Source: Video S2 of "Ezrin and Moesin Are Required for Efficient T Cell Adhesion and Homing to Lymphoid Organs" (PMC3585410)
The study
ERM proteins link plasma membrane proteins to the actin cytoskeleton. The authors make mouse CD4+ T cells lacking ezrin (gene deletion) and depleted of moesin (siRNA), and compare them with control cells in tests of adhesion, shape, migration and trafficking.

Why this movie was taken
It shows the static (no flow) endothelial assay with wild-type T cells only. A confluent monolayer of 3B-11 mouse vascular endothelial cells was serum-starved and treated with TNF-α to raise VCAM-1, a β1 integrin ligand; activated CD4+ T cells were then added to its upper surface. Single panel, transmitted light (DIC, 20× objective), no fluorescent marker. One image every 30 s for 2 h at 37°C; the printed clock is h:min:s, 00:00:00 to 01:59:30. The scale bar is labelled 10 µm, but this makes the T cells look unusually small, so treat sizes with caution.

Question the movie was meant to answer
How do wild-type T cells behave on a TNF-α-treated endothelial monolayer without flow; do any change position relative to it, and does their shape or optical appearance change over time?

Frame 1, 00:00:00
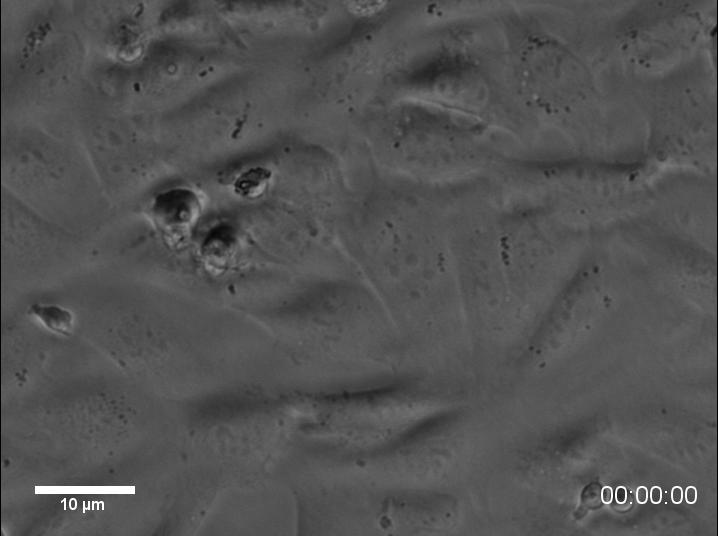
The system is an inflamed vessel wall in miniature: activated CD4+ T cells lying on a sheet of endothelial cells. TNF-α typically acts through NF-κB to make endothelium display VCAM-1 and ICAM-1. T cells bind these through the integrins α4β1 and LFA-1, then polarise, with an actin-rich leading edge in front and a uropod behind. They crawl in search of a place to cross, at or near a junction or through an endothelial cell body. Ezrin and moesin tie membrane proteins to cortical actin, especially in the uropod, so they could affect adhesion, stiffness and squeezing. These wild-type cells supply the baseline, without shear to help or dislodge them.

At this moment the endothelium is broadly spread and continuous, its thin cells marked by granules and low ridges, with no obvious gaps. A small, compact cell at the left, drawn out to a point at one end, is probably an adherent, already polarised T cell; another small cell near the clock may be one too. The two large, high-relief bodies and their granular neighbour are harder to assign, and may be rounded or dying endothelial cells. The likely T cell's sharp, contrasty outline suggests that it still sits on top of the sheet, but one image cannot establish its depth or whether it is moving.

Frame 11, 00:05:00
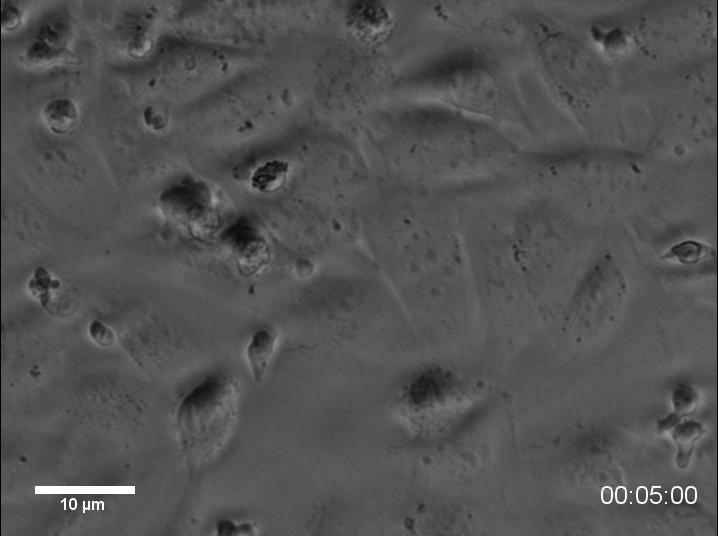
Activated T cells are now adhering and crawling on the endothelium. More small, contrasty cells occupy the surface, some probably freshly settled from the medium and others crawling in. One appears beside a contracted body, then moves away with a broad front and a tapered rear. That is the polarity expected when actin assembly pushes the front and myosin retracts the uropod. The left cell loses its point, becomes a compact oval and moves only modestly, some of it shared drift of the field. The lower-right cell goes from compact to forked, then joins others in a cluster.

The endothelium is not passive: within about 90 seconds a long ridge gives way to two compact, high-relief bodies, probably actomyosin-driven retraction after lost attachment, though late division is possible. I see no clear bare gap.

The large granular bodies persist and shift mainly with the sheet, supporting a non-T-cell identity. No T cell has clearly lost its contrasty outline, so crossing is not shown yet.

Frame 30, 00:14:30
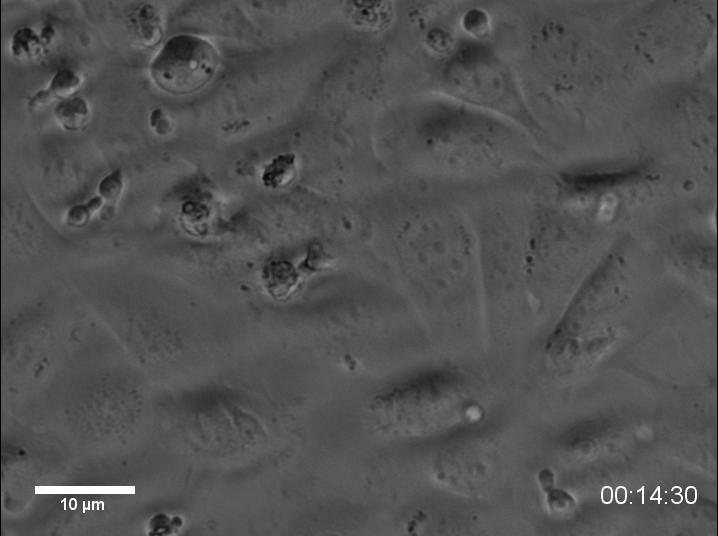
Three T cells now cross the endothelium. At the left, the small oval cell slides under an endothelial edge from 00:06:00, loses its sharp outline within about a minute and travels on as a pale crescent for several cell widths, reaching the lower-left endothelial cell by 13:30. At the right, a polarised T cell flattens into a fan between 08:30 and 09:00. The spindle-shaped one beside it spreads from 08:00 and has lost its outline by 10:30. Both then move side by side, still flat, into the area of the granular endothelial cell. In other work, T cells beneath a monolayer lack the dark periphery of cells on top, lie flatter and cover more area (PMC5810271). These three match, and stay pale while travelling. Entry at edges suggests passage between endothelial cells, though junctions are unlabelled and no gap is resolved.

On top, two drop-shaped cells near the left edge advance with uropods trailing, then meet. The tapered cell farther down turns back and spreads against a contracted body.

Near the upper left, an endothelial cell draws in its edges and becomes a smooth sphere over about eight minutes, probably mitotic rounding. The contracted pair stays rough and vesicle-rich, favouring injury. The large lower-left body respreads, so its retraction was reversible.

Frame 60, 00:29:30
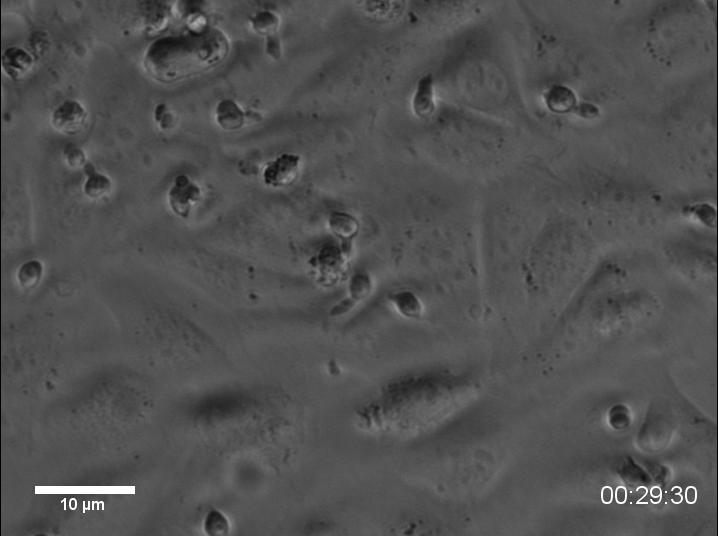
T cells that have crossed stay beneath the endothelium and keep moving there. The two flattened cells at the granular endothelial cell hold smooth, curved outlines within its area through 29:30, sliding along it without regaining a sharp edge. Such persistent flatness while moving fits crawling beneath the sheet better than brief spreading on top. The left-hand cell is harder to follow, but a small ringed patch at the lower-left endothelial cell is probably part of it. A third flat cell near the clock, pale by about 20:30, edges past a parked round cell and is fan-shaped by 29:30; its entry is not seen.

More cells settle on top (one hovers blurred above the sheet), and most polarise. The parked cell appears round at about 15:00, drifts in a straight line and stops by 17:00, probably held by adhesion without a front, or not viable. Two cells in contact at the left edge separate by 19:30. At the vesicle-rich body, one T cell turns pale and ruffled at about 24:30, yet a sharply outlined cell is there again by 29:30, so brief paleness alone is weak evidence.

The smooth endothelial sphere elongates after 27:00 and is indented on one side by 29:30, which supports mitosis. At the right, a thick endothelial ridge flattens.

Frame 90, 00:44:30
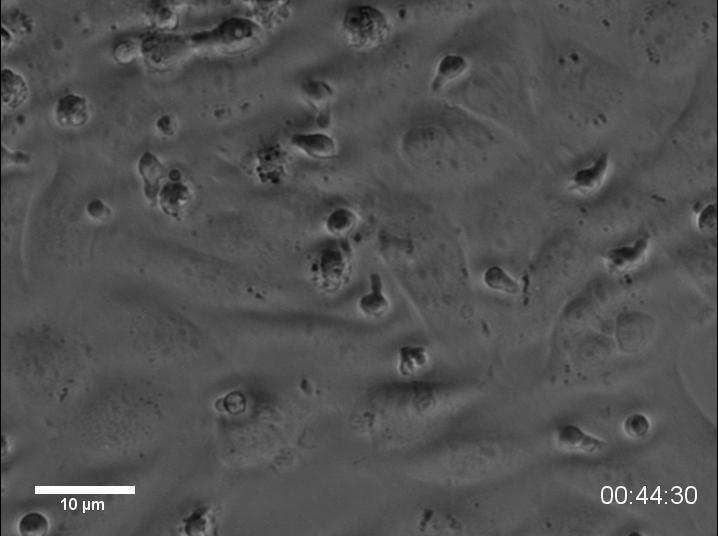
T cells go on crossing, and one entry is caught almost frame by frame in the upper centre. A T cell lingering at an endothelial edge rounds up by 40:00, caves in at 40:30 as its sharp outline fades, and is replaced by dark and pale folds just inside that edge by 41:00. The change within about 30 seconds suggests rapid squeezing through the edge, then actin-driven spreading below. A second T cell crawls over the same place and stays sharply outlined, so the difference is depth, not local optics.

The flat, fan-shaped cell from beside the clock travels to the granular endothelial cell and reaches its border by 34:30, never regaining a sharp edge. Pale, smooth-edged shapes then overlap and slide past each other there through 44:30, about three cells sharing the space beneath one endothelial cell.

Elsewhere paleness is brief: a T cell near the vesicle-rich body is flat and pale at 37:00 but sharp again by 37:30, probably after probing. The second upper T cell had lost its uropod and stood round from 34:30 to about 40:00 before repolarising, so polarity is reversible. The round cell near the clock barely moves.

The endothelial sphere cleaves by 32:00 into two bodies, which elongate and flatten while still joined, confirming mitosis.

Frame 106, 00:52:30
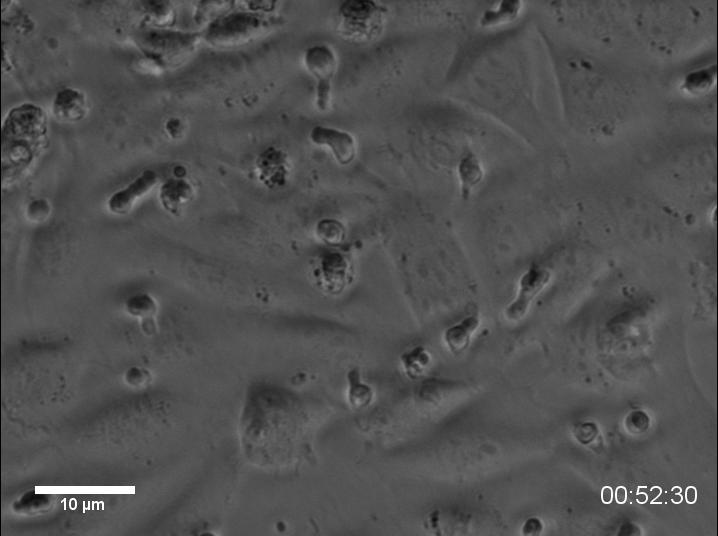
A T cell is now seen passing at the granular endothelial cell. It reaches the border polarised, retracts its uropod and rounds up by 47:00. Over the next minute the sharp body shrinks at the edge while a pale lobe appears directly inside it, and by 48:30 no sharp outline remains. This handover at an endothelial margin is what squeezing between cells should look like, though no gap is resolved. The newcomer joins about three flat T cells already there; their broad, smooth shapes slide past each other, now spread, now drawn up. Repeated use of one site resembles the preferred exit sites described for other leukocytes (PMC8437435).

In the upper centre, the cell that entered earlier keeps shifting as a pale form with a curved edge. Near the upper left, a pale wedge slides several cell widths from 49:30 without a sharp outline, probably another cell beneath the sheet, its entry unseen.

On top, one T cell near the lower-left endothelial cell leaves quickly after 50:00, trailing its uropod, while a compact cell travels past with little tail. In the upper pair, one uropod stretches to touch its neighbour, then separates by 52:30, suggesting transient adhesion. The round cell near the clock stays put.

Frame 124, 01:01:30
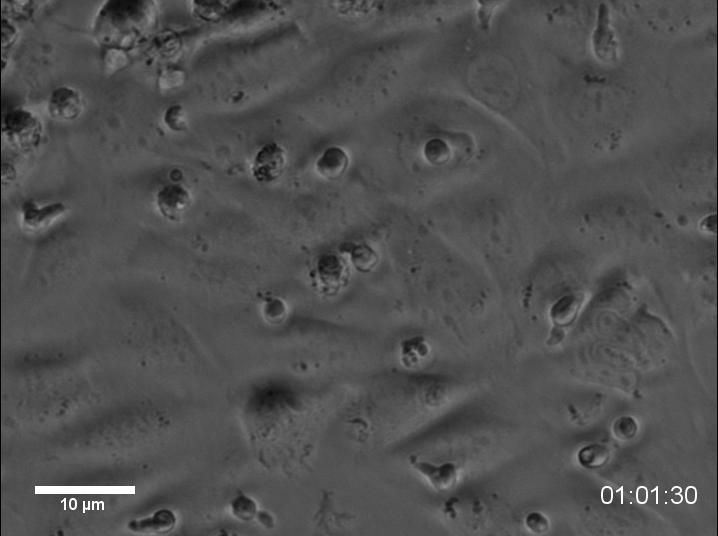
Another T cell crosses at the granular endothelial cell. A forked T cell at its far side rounds up by 58:30, then shrinks at the border from 59:30. By 01:01:00 only a dark crescent edges a smooth, pale fan inside, about 90 seconds of lost contrast. The T cells already below also explore: a pale oval slips out past the near border at 53:00 and returns by about 56:00, still without a sharp outline. Curved, ringed folds fill much of the endothelial cell by 01:01:30, as several flattened cells pressed together would give. One more T cell crawls up from below and rests sharply outlined at the near border, so it is still on top.

In the upper centre, a T cell on top retracts its uropod by 55:30 and hardly travels. The pale form beside it is a second cell below: its smooth outline is already separate by 54:00, and by 01:01:30 it surrounds the round body.

Near the upper left, a second endothelial cell draws in and starts to round up from 58:30, perhaps for mitosis. The neighbour of the stationary cell near the clock flattens, then regains a sharp oval outline, so spreading remains reversible for some cells.

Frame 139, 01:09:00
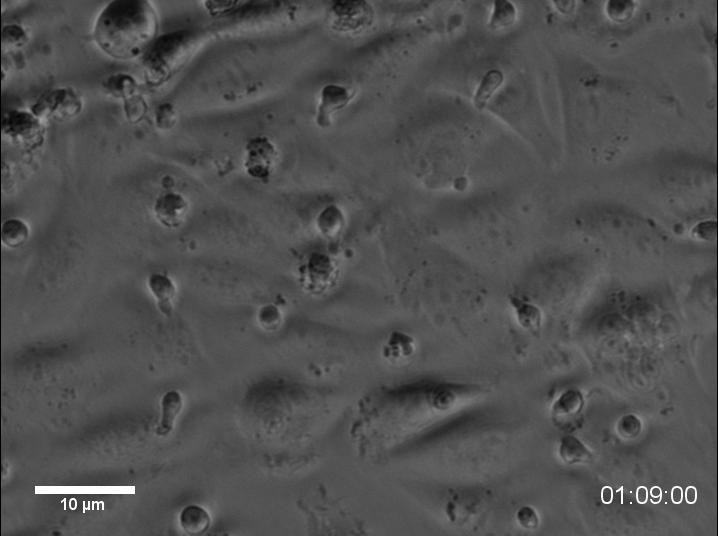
The polarised T cell at the granular endothelial cell's near border now crosses too. Sharp at 01:02:00, it is half faded at the edge by 01:02:30 and has no outline by 01:03:30, leaving smooth, pale contours inside and a curved edge beside the border. By about 01:08:00 a crowded rosette of rounded, ringed outlines fills the endothelial cell, which fits the roughly six T cells that have gathered there since the start. A darker ridge rises along its upper margin as they pack in, either lifted by them or drawn up by endothelial contraction.

The upper-centre pair confirms that paleness can mark a separate cell below. The sharply outlined T cell crawls off by 01:04:00, while the pale, curved form stays behind and drifts the other way, keeping a smooth edge through 01:09:00.

Other T cells remain polarised on top. One travels down from the upper edge, uropod trailing, nearly to the granular cell by 01:09:00. The lower forked cell crawls over to the neighbour of the persistently stationary round cell and slows there, probably through contact. The upper-left endothelial cell is a smooth sphere by 01:04:30, which favours mitotic rounding.

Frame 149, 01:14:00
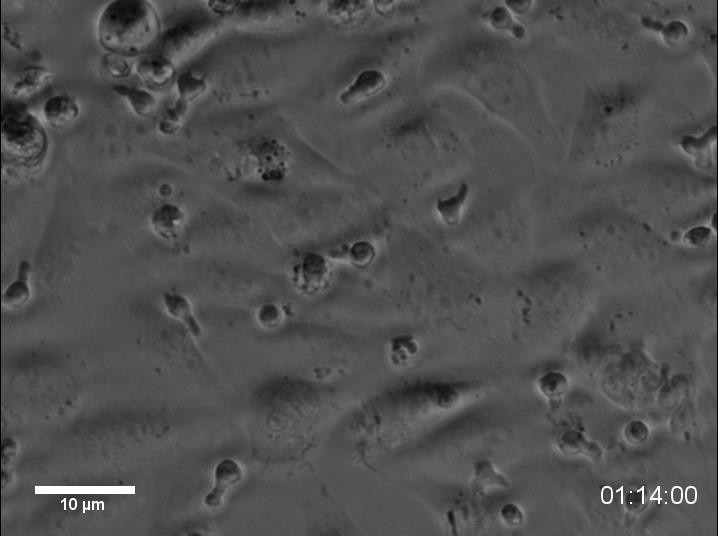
T cells keep crossing between searching and polarised states, and the motion at the granular endothelial cell favours flattened T cells beneath it. Its pale folds keep reshaping from 01:10:00, and by 01:14:00 pale, dark-edged shapes reach past its far border. This resembles lamellae of T cells advancing under the sheet better than static folding, though endothelial ruffling is not excluded. A similar pale form in the upper centre shifts about a cell's width by 01:10:00, then fades into an endothelial ridge.

The T cell that had nearly reached the granular cell apparently meets its neighbours at the border, and one of this group crawls away downward, so arrival there does not commit a cell to crossing.

At the left edge, a round T cell grows a trailing uropod by 01:12:30 and crawls off, a switch probably set by front actin assembly and rear contraction. An upper-centre cell rounds, then repolarises by 01:11:30. Another brushes past a rounded granular body without stopping. The cell near the clock remains stationary.

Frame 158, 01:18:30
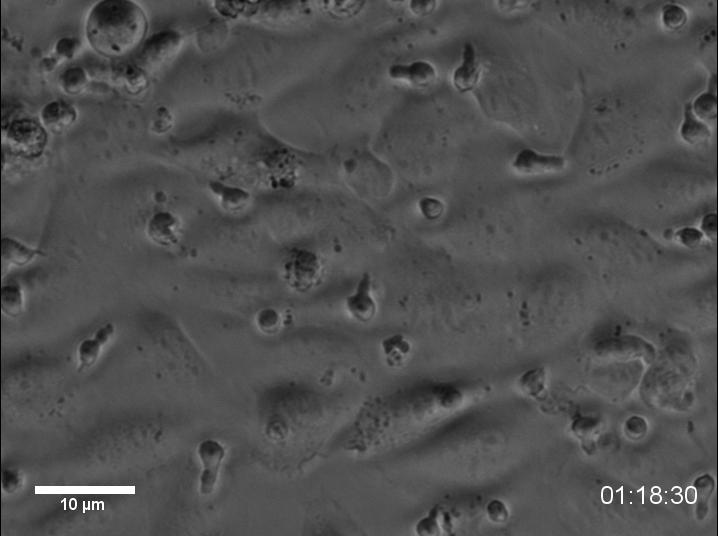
Flattened T cells stay active beneath the endothelium at several places. In the upper centre, the dark fold in the ridge opens into a smooth-edged oval by 01:17:00, then shifts away, still without a sharp outline. A pale form has been traced within this endothelial cell since a T cell entered it, so this is probably the same cell pushing an actin-rich lamella under the sheet, although thin endothelial edges are sharpening nearby. At the granular endothelial cell, the rosette resolves by 01:18:30 into two broad, adjoining shapes with curved edges, each large enough for more than one T cell. Near the upper left, another pale, smooth oval lies under the sheet beside a granular body from about 01:17:30; its entry was not seen.

On top, one T cell crawls in from the right edge over several cell lengths, uropod trailing, without pausing at endothelial borders. Others leave partners: one overlaps a neighbour at 01:15:30, separates and moves off polarised, while another peels from the vesicle-rich body and repolarises. Contact therefore neither holds these cells nor commits them to crossing. A central cell rounds up instead, the upper-left endothelial sphere stays smooth, and the cell near the clock stays put.

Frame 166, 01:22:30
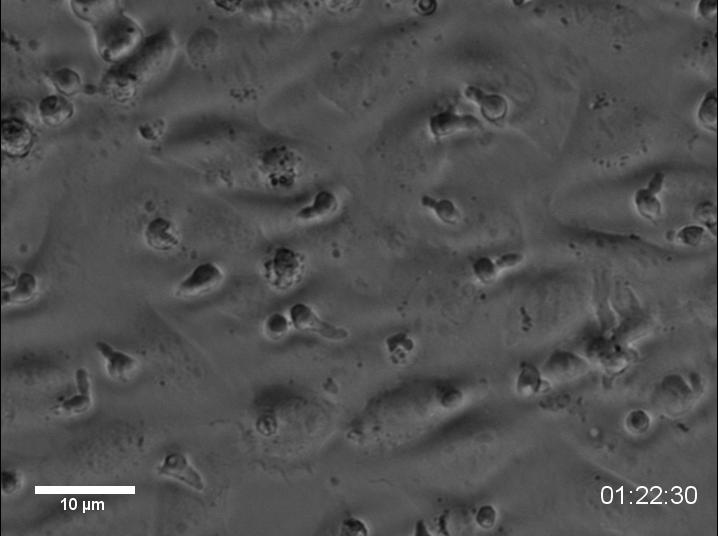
The T cells gathered at the granular endothelial cell begin to disperse beneath the sheet. From 01:20:00 the two broad shapes break into smaller ones. By 01:22:00 pale, smooth-edged fingers reach past the far border toward the endothelial ridge above, and a separate flat body slides away to the side by 01:22:30. Their separate paths and travel of more than a cell width fit T cells crawling off beneath neighbouring endothelium better than static folds. The crumpling centre they leave suggests that the endothelial cell also contracts as its cargo moves out.

The upper-centre pale cell partly comes up: a dark knob at its rim grows into a sharply outlined body at 01:19:00 while the pale edge remains beside it, then shrinks by 01:20:00 into a pointed, pale form that probably moves off upward. This looks like a T cell pushing part of itself through the sheet and withdrawing.

On top, a T cell from the left edge brushes a neighbour and crawls on. Another meets a cell in the upper group, then a polarised cell leaves downward. The cell near the clock stays put.

The large upper-left sphere elongates from 01:20:00 and is constricted by 01:22:30, about 18 minutes after it finished rounding and so on the timing of the first division, which favours mitosis over blebbing.

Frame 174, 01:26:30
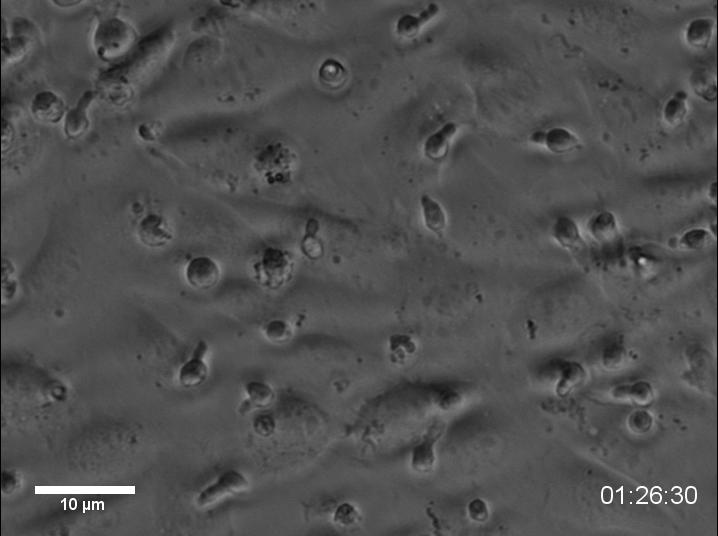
The T cells that hid beneath the granular endothelial cell have now largely left it. Its pale fingers stretch to the endothelial ridge above by 01:23:30, then fade there, while other flat bodies reach the field's edge beneath the neighbouring sheet, still pale. A compact dark centre remains, probably the contracted endothelial cell body. From 01:24:30 the ridge darkens and thickens, and at 01:26:00 two sharply outlined round cells stand on it, with no T cell close enough half a minute earlier to have crawled there. They most likely came up from below where the pale forms had gone. Human T cells in a flow assay were reported not to resurface (PMC9254146), so this needs labelled cells to confirm.

Meanwhile, one T cell crawls to the ridge on top, rounds up by 01:24:00 and emerges on the near side trailing its uropod. Paleness is also brief elsewhere: a mid-field T cell spreads and pales by 01:24:30, then crosses the large lower-centre endothelial cell sharply outlined. Another leaves a round partner and repolarises, while one at the left rounds up and stalls.

The upper-left sphere is now single and clearly smaller after its constriction, its partner lying beyond the field's edge, as cell division would leave it. The cell near the clock stays put.

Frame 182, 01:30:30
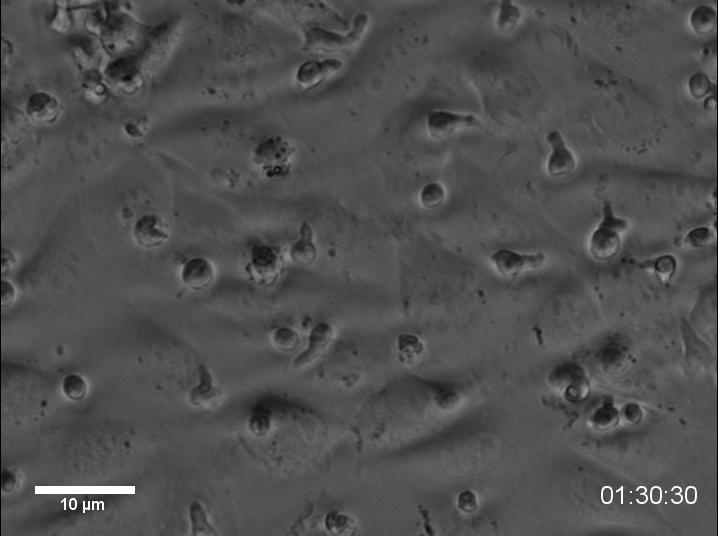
A flat T cell leaves the endothelial ridge and travels beneath the sheet. A pale, lobed cell appears just below the ridge at 01:28:00, beside a round, sharply outlined T cell that stays visible on the ridge, so these are two cells at different depths. The pale one moves steadily away, still low in contrast at 01:30:30, and needs no sharp outline to advance. That suits crawling between endothelium and substrate. Its entry is not seen; it may be one of the cells that dispersed from the granular endothelial cell.

Of the two round cells at the ridge, one repolarises by 01:29:00 and crawls off trailing its uropod, while the other stays until another T cell crawls into contact. At the granular endothelial cell, sharply outlined T cells now sit around a compact dark centre.

The smaller upper-left sphere loses its smooth contour from 01:28:30 as T cells crowd around it. After its division, surface blebbing and early respreading are the likeliest reasons, though part of the lobed outline belongs to the T cells themselves; whether they disturb it is unknown. The cell near the clock stays put.

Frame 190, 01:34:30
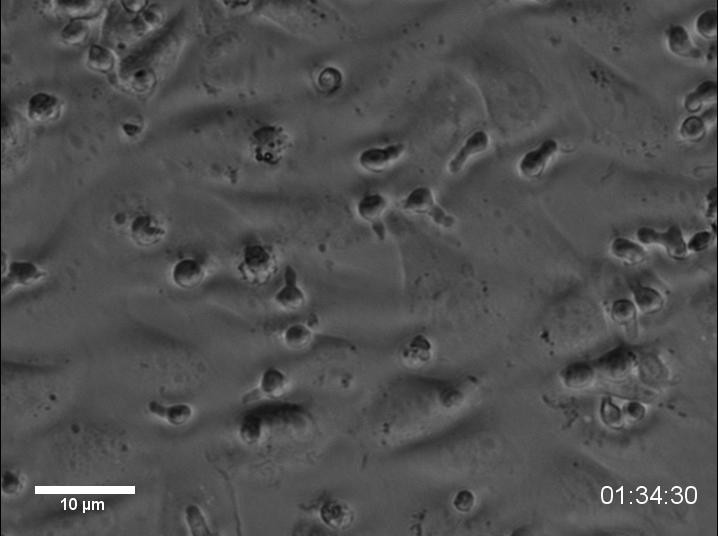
The flat T cell from the ridge can be followed throughout, and it explores in both directions beneath the endothelium. It glides on past the granular endothelial cell, stretches out at 01:31:00, turns, and from 01:32:00 extends back toward that cell. It reaches the far border by 01:33:00 and is the pale oval there at 01:34:30. Over six minutes without a sharp outline, with continuous travel and shape change, is hard to explain by brief spreading on top.

A small, sharply outlined cell at the granular cell becomes a paler, elongated capsule by 01:32:00. At 01:34:00 a sharp cell stands just past the border, tail pointing back. This quick sequence looks more like spreading and recoil on top than entry and return. The endothelial ridge flattens meanwhile, then darkens again, suggesting reversible contraction.

Elsewhere, a round mid-field T cell repolarises by 01:32:30, while others crawl several cell lengths, uropods trailing. Of the upper pair, one crawls toward the upper-left body left by division, where T cells still crowd; its partner rounds up by 01:33:00 and stalls. The cell near the clock stays put.

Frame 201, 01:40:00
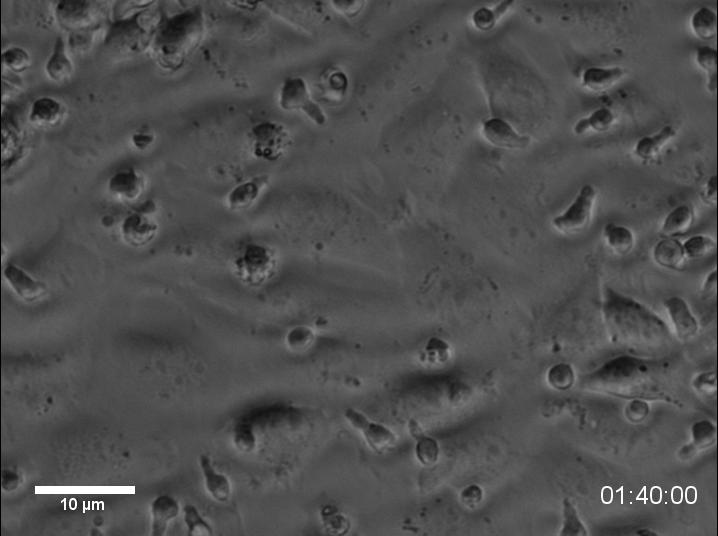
The endothelium is remodelling strongly around the granular cell. Just above it, a flat area bounded by fine edges by 01:38:00 becomes a raised, triangular body between 01:39:00 and 01:40:00, while the granular cell is drawn into a pointed spindle. Actomyosin contraction pulling in endothelial edges is the likeliest cause. The triangle looks too broad for one T cell, though flattened T cells beneath could contribute. No bare gap is clear.

The flat T cell at the far border gains contrast: by 01:36:30 a darker, elongated cell lies just beyond it and soon leaves toward the field's edge. If this is the same cell, it has probably resurfaced after some eight minutes beneath, though a cell arriving on top is possible. On the opposite border, a T cell rounds up by 01:37:30 and parks.

Mid-field, two T cells meet a round one, turn pale at 01:38:00, then crawl past the large lower-centre endothelial cell, sharply outlined and trailing uropods. Their partner stays, as does the cell near the clock. The formerly stalled round T cell at the left repolarises by 01:37:00 and moves to a granular body, so stalling is reversible.

